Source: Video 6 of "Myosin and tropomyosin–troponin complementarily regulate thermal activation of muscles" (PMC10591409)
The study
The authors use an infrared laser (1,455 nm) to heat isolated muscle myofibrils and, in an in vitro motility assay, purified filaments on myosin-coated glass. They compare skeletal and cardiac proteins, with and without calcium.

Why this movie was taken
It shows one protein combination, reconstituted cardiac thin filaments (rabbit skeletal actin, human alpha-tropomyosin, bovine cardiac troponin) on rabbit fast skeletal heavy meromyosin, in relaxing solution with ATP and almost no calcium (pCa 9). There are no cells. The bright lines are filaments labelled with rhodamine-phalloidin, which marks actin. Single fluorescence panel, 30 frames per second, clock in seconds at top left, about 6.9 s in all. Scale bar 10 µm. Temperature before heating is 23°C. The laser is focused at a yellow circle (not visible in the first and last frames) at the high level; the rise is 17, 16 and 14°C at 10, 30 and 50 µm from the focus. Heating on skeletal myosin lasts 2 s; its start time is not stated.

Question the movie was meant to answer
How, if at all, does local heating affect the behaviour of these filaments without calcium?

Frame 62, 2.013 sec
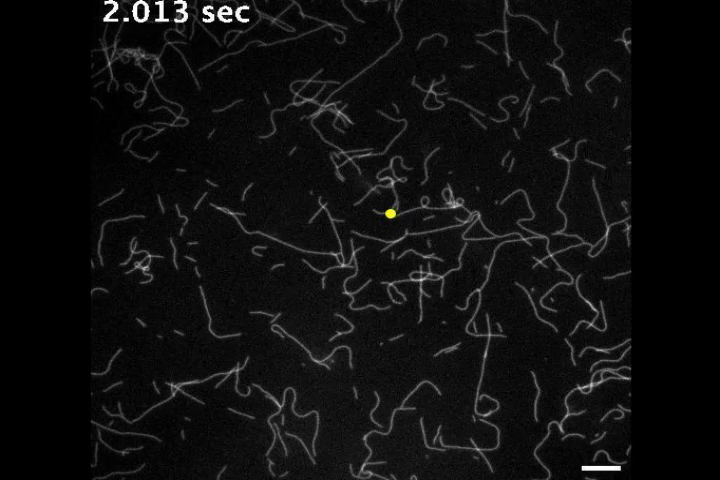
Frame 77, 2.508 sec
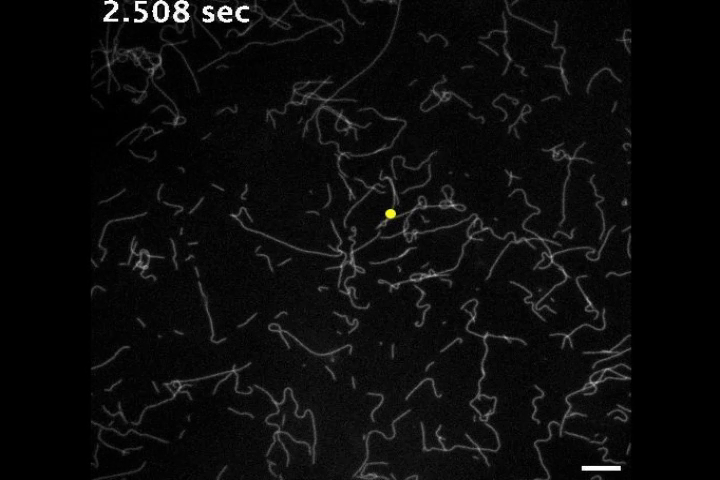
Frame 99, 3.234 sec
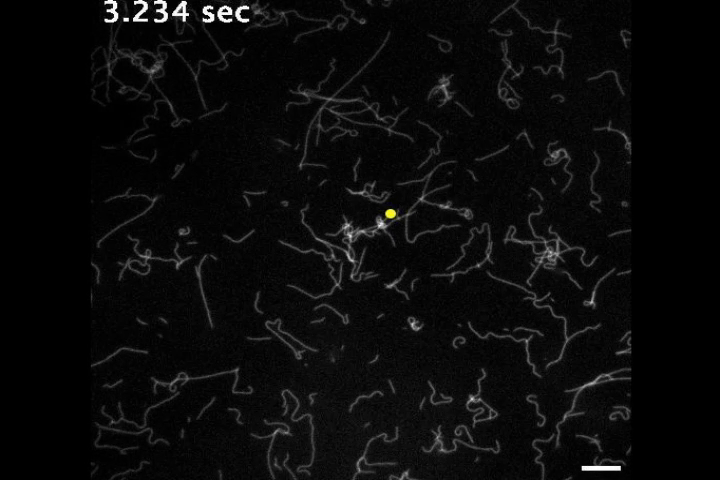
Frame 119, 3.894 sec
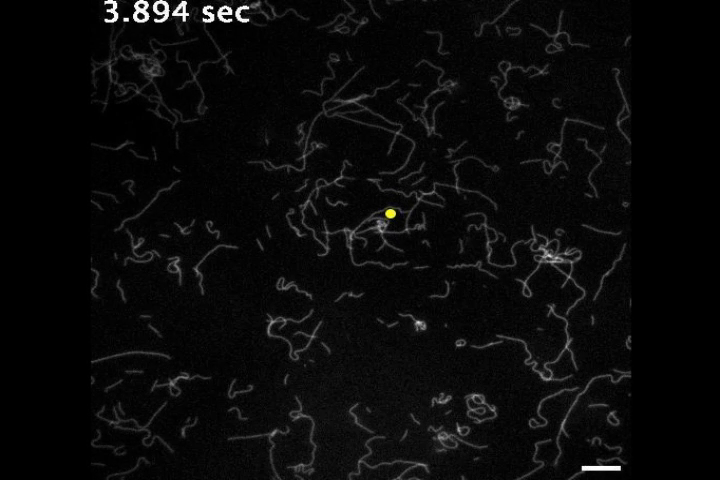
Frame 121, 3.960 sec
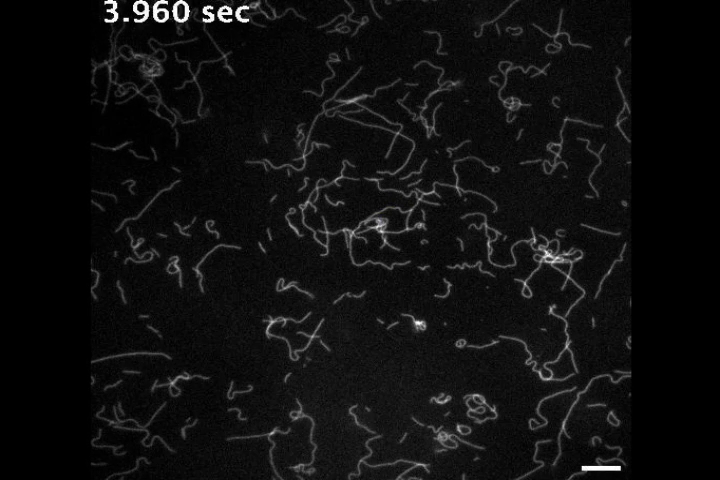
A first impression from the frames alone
Switch-on within about 0.1 s and near-arrest within about 0.15 s. Frames show: directed motion rises above wobble about 0.1 s after the laser mark appears, and long filaments nearly stop about 0.15 s after it disappears, while a few strands creep until about 4.3 s. Inference: regulation follows temperature closely, so strongly bound heads do not hold the filaments open for long once cool. So rapid a recovery is hard to reconcile with troponin-tropomyosin escaping fully into solution. The slow creep could be residual activation or elastic straightening.

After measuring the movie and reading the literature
Heated muscle filaments start slowly, stop fast
In three movies without calcium, laser-warmed muscle filaments crept within about 0.1-0.2 s but gained speed more slowly than their own dye says they warmed, whereas on cooling they nearly stopped within about 0.1 s; the cause of the slow start is untested.

Two limits come first. No independent thermometer exists in these movies, so temperature is inferred from dye brightness; and the mechanism is untested.

The first reader saw calcium-free cardiac filaments start about 0.1 s after the laser and almost stop about 0.15 s after it ends, and inferred that regulation follows temperature closely. The stop holds. The start is only partly right.

The mark covers frames 61-119 and brightness steps within one frame of it. I tracked filament tips, taking direction from a separate window so that jitter averages to zero.

Within 40 µm, speed falls from 17.3 µm/s at plateau to 4.9 by the second cool frame and 3.6 at 0.10-0.13 s. Later creep there matches the residual warmth expected from the paper's own steady speeds; farther out filaments are slower than predicted. In V2 near the focus they are faster than predicted at laser-off, so a short off-lag is possible.

On heating, motion is detectable at about 0.1 s but reaches only 4.0±1.0 of 17.3 µm/s near and 1.6±0.4 of 9.0 far. Long filaments alone agree. Per tip, 13-17 of 19 near and 42-44 of 53 far fall below the temperature prediction, depending on bleaching correction. A fitted extra lag is 0.4-0.8 s here, 0.2-0.4 s in V2 and 0.5-1.2 s in V3: 3 of 3 calcium-free movies on skeletal myosin. With calcium (V5) it is 0.005-0.15 s, and near-focus filaments reach 14.2 of 17.3 µm/s by 0.03-0.07 s.

Evidence against: if all the main movie's fading came at laser-on, near speed relative to plateau (0.23, interval 0.13-0.36) would include the prediction, 0.31. V2 near the focus needs little lag after 0.2 s. V5 far from focus is itself somewhat below prediction. V3's outer ring has 7 fast tips. V7 and V8, on cardiac myosin, also start slowly, but their bleaching and steep speed-temperature curve make them undecided. The paper's 0.5 s plateau leaves heat flow a real rival.

Final speeds of 0.3-1.2 µm/s, below bare actin's 4.3, exclude lasting loss of troponin-tropomyosin, not local detachment and rebinding.

The source plots steady speeds only (Figs 2, 3, S3). The nearest opened outside paper, PMC8476120, reports stochastic myosin binding and concerted release at intermediate calcium, without heat or sliding. The time course is what is left as new, and key earlier papers were unreadable.

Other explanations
A. Late temperature plus steep temperature dependence (0.25). For: paper gives plateau within about 0.5 s, V2 near and V5 far as above, V7/V8 undecided. Against: V5 near is at 14.2 of 17.3 µm/s by 0.03-0.07 s (n=9); fits keep a lag under every bleaching correction. Missing test: an independent fast thermometer in this chamber; cannot be run.
B. Regulation follows temperature closely both ways (first reader; 0.1): fits cooling, not heating.
C. Defocus mimicking heating: filament width unchanged in V2, one 0.135 µm sampling step wider in the main movie. Unlikely.
D. Static pinning by dead heads, or slack taken up before tips move: not excluded; pCa 5 filaments already move, so V5 does not test it.
E. Lasting escape of troponin-tropomyosin: bare actin moves 4.3 µm/s at 23°C; filaments end at 0.3±0.1 (far) and 1.2±0.7 (near), so regulation is back. Local detachment with rapid rebinding, as the paper's 'partial dissociation' allows, is untested.
F. Elastic straightening for some creeping strands: possible, not needed for the near-focus average.

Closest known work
Nearest opened: PMC10591409 (source; passages, figures above): same movies and steady-state curves; left as new is the time course, slow start against fast stop. PMC7179743 (review by the same group, part read; word search): 0.2 s heat pulses give transient, reversible myocyte shortening, calcium-free sliding above about 35°C; no lag found. PMC8476120 (passages): at intermediate calcium, myosin joins regulated filaments stochastically and leaves in a concerted collapse; similar slow-on/fast-off logic, but no heating or sliding. PMC4303648, PMC5431769: abstracts only; cooperative myosin-assisted opening. Ishii 2019, Oyama 2012 and 2020, Brunet 2012 were not readable, so an earlier time course is not excluded.

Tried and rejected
Unsigned short-filament speeds: resting jitter of 2 µm/s hides onset. Signed short-filament tracks: same asymmetry, small n. A loading script returned nothing, replaced by checks. V7/V8 as further support, withdrawn: brightness ends at 0.76-0.83 of start, and predictions straddle the data (V8 near at 0.27-0.5 s: 0.32±0.11 against 1.63 or 0.48; V7 near 0.04±0.09 against 0.98 or 0). Claim that the near lag wholly vanishes with all fading at onset: withdrawn, since the own-track fit still gives 0.4 s, though the plateau ratio then overlaps prediction. All-or-none starting per filament: not separable from graded speeding.

